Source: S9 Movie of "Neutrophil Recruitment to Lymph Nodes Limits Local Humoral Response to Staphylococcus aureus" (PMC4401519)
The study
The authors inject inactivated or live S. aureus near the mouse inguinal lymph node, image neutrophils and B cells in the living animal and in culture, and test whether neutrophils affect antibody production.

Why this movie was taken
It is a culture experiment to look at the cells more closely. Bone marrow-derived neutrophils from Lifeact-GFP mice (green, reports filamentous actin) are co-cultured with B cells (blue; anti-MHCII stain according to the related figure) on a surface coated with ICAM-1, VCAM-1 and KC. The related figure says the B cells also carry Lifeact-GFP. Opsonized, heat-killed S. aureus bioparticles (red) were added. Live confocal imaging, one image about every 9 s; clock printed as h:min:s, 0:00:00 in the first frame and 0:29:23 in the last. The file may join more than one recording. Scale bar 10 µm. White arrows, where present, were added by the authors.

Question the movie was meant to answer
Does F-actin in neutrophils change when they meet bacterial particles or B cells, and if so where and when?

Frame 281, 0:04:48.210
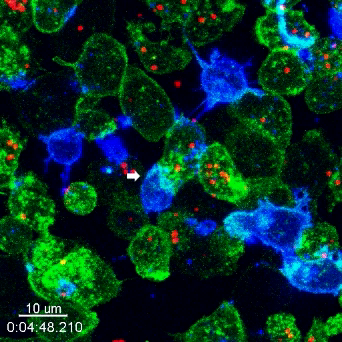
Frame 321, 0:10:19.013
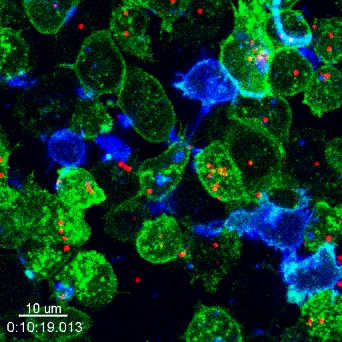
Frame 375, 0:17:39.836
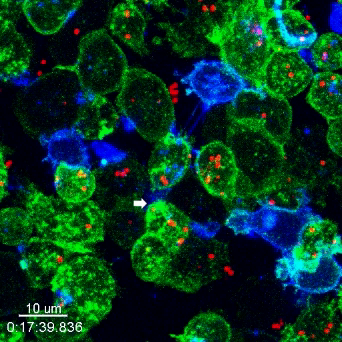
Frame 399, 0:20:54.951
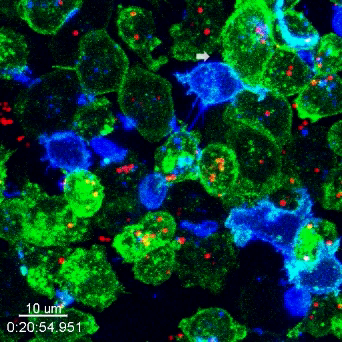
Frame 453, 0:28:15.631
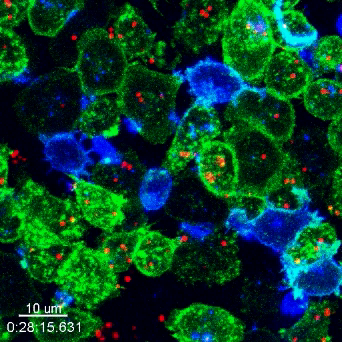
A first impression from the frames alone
Long-lived membrane processes may guide the neutrophil to the spiny cell and supply its MHCII spots. Fine MHCII-positive processes run from the spiny cell to the central neutrophil in sampled frames from 0:42 to 20:54. By 22:28 the neutrophil has moved up along that line and meets the cell body. MHCII spots lie near the attachment region early and over much of the neutrophil later. The notes treat the advance and the spots separately. One possibility is that the processes are adhesive tracks and that the neutrophil strips membrane from them. The field-wide MHCII brightening near 20:00 prevents reading brighter spots as accumulation, and no fragment is seen detaching.

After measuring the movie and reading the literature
Membrane threads precede contact but guidance is unproven
In two cell pairs of one recording, thin MHCII-stained threads joined an immune cell to a spot at a neutrophil's edge minutes before the two cells met, but nothing tested shows that the threads guided the neutrophil or gave it its MHCII spots.

The tests that could show guidance or transfer (cutting a thread, blocking adhesion, 3D imaging, a B-cell-only label) cannot be done on this movie. What follows is one pair followed in full and a second checked, in one recording.

A spiny MHCII-positive cell and a neutrophil are joined by fine threads. At 21 of 21 time points printed up to frame 406 they stand above background. The authors call the cell a B cell; MHCII alone would not exclude a dendritic cell (inference).

The beginning matters. At 8 s the neutrophil already reaches the thread base. It withdraws, returns to 1.7 µm at about 250 s, withdraws to 5-8 µm, and closes the last 3.4 µm within one image interval by 1314 s. The late event is a re-contact.

Are the threads tracks? They appear to continue over the neutrophil's border towards a slow-moving MHCII patch beside a second neutrophil. The tip of the last protrusion starts 0.9-2.1 µm beside the main thread, which then shifts. Against my reading, the protrusion's base overlaps that thread, the net advance is roughly parallel to the threads, and a short spike points to the protrusion site. In the second pair the thread also comes before contact; the actin cap forms away from it, then reaches its side. So 2 of 2 followed pairs have a thread first. Yet another neutrophil met the same spiny cell without a visible thread. Guidance is neither shown nor excluded; projection cannot tell passing over from adhering.

Do they supply the spots? Spots are there from the first frames. Raw counts rise from 3.7 to 5.0 by the end, but the footprint also grows, and area- and gain-normalised measures show no rise. Two extra spots would be missed, so this is weak evidence of absence. Three of seven comparison regions without a visible thread to this cell also carry spots. Earlier contact, antibody uptake and own MHCII remain possible. The later brightening is a field-wide 1.31-fold step.

The paper already names nanotubes (Fig 4E), and S4E-F appears to show this very contact and its actin rise. It does not discuss guidance or spots. Neutrophil nibbling of B cells and class II transfer to neutrophils are published.

The threads are real and in the source paper. Guidance and membrane supply are unsupported. What is left as new is only an order of events: thread before contact in two pairs, with full withdrawal and re-contact in one.

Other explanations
THREADS (about 0.5 passive tether, as above)
1. Active probing or adhesive nanotubes of the B cell, the authors' wording: about 0.3. For: spikes all round the cell; a short third spike at 392-406; actin and MHCII at contact points. Against: main threads straight and nearly fixed for about 15 min.
2. Adhesive track guiding the neutrophil (reader): about 0.15. For: threads come first in 2 of 2 followed pairs; net advance roughly parallel to them; spike at the protrusion site. Against: the neutrophil repeatedly turned to the small B cell below; protrusion tip beside the main thread; cap in pair 2 first formed about 15-25 px away; at least one contact on the same cell without a visible thread. Chance is not excluded.
3. Artefact: under 0.05. The gain step explains later brightness, not the threads.

SPOTS (separate question)
4. Antibody or debris uptake, or the neutrophil's own MHCII: about 0.4. For: live anti-MHCII stain and Fc receptors (inference). Against: only 9% of spots lie on bacteria, 4% expected, so bacteria are not the main carrier.
5. Transfer from any earlier cell contact in the co-culture, including the movie's first contact: about 0.35. Compatible with published trogocytosis.
6. Stripped from these threads: about 0.2. For: density is higher here (mean 3.0 per 1000 px) than in 4 of 7 comparison regions (0.1-0.4), and patches adjoin the cell. Against: 3.5 at lower left, 1.9 at NW and 1.1 at upper right without a visible thread to this spiny cell; no detachment seen; no clear gain. Movement along the main thread is unresolved: no directional shift peak (at most 0.13), but 6 of 1020 residuals exceed 4 sd and lag-1 correlation is 0.37, so slow or fixed irregularities exist.

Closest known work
Nearest: PMC4401519 (opened; source). Same threads, called nanotubes, and apparently the same contact event plotted for actin. Left as new: only the order of events (contact, withdrawal, thread, re-contact in 1 pair; thread before contact in 2 of 2) and threads running past the neutrophil edge. Neither is shown to have a function.

PMC12187842 (opened): neutrophils nibble live B-1a cells, with live imaging. Same cell classes; septic mice, dye not MHCII, no threads in passages read.

PMC4892539 (opened): HLA class II passes from monocytes to neutrophils on contact. Same molecule class and recipient; did not test B cells.

PMC3022012 (opened): macrophages take antibody-labelled B-cell surface as submicron puncta within minutes. Similar spots; different recipient, opsonising antibody.

Abstract only: PMC3777198 (Fc-receptor-mediated transfer of CD8 into neutrophils), PMC3736131 (neutrophil cytonemes reel in bacteria), PMC11011538 (nanotubes between B-lymphoma cells).

In ten searches I found no paper of a neutrophil following a B-cell thread.

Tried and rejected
Spot accumulation: no rise in area- or gain-normalised measures; raw counts do rise from 3.7 to 5.0, and after 394 rho is 0.50, but the footprint grows too; power is low, so a small gain is not excluded. Material moving along threads: no directional peak, but fixed or slow irregularities present. Spots as bacteria-bound antibody: 9% overlap. Advance exactly along the main thread: the tip is beside it, the base overlaps it. Repeat in S5: not resolvable. Not done: a survey of all thread-joined pairs and all contacts, so no rate is claimed.

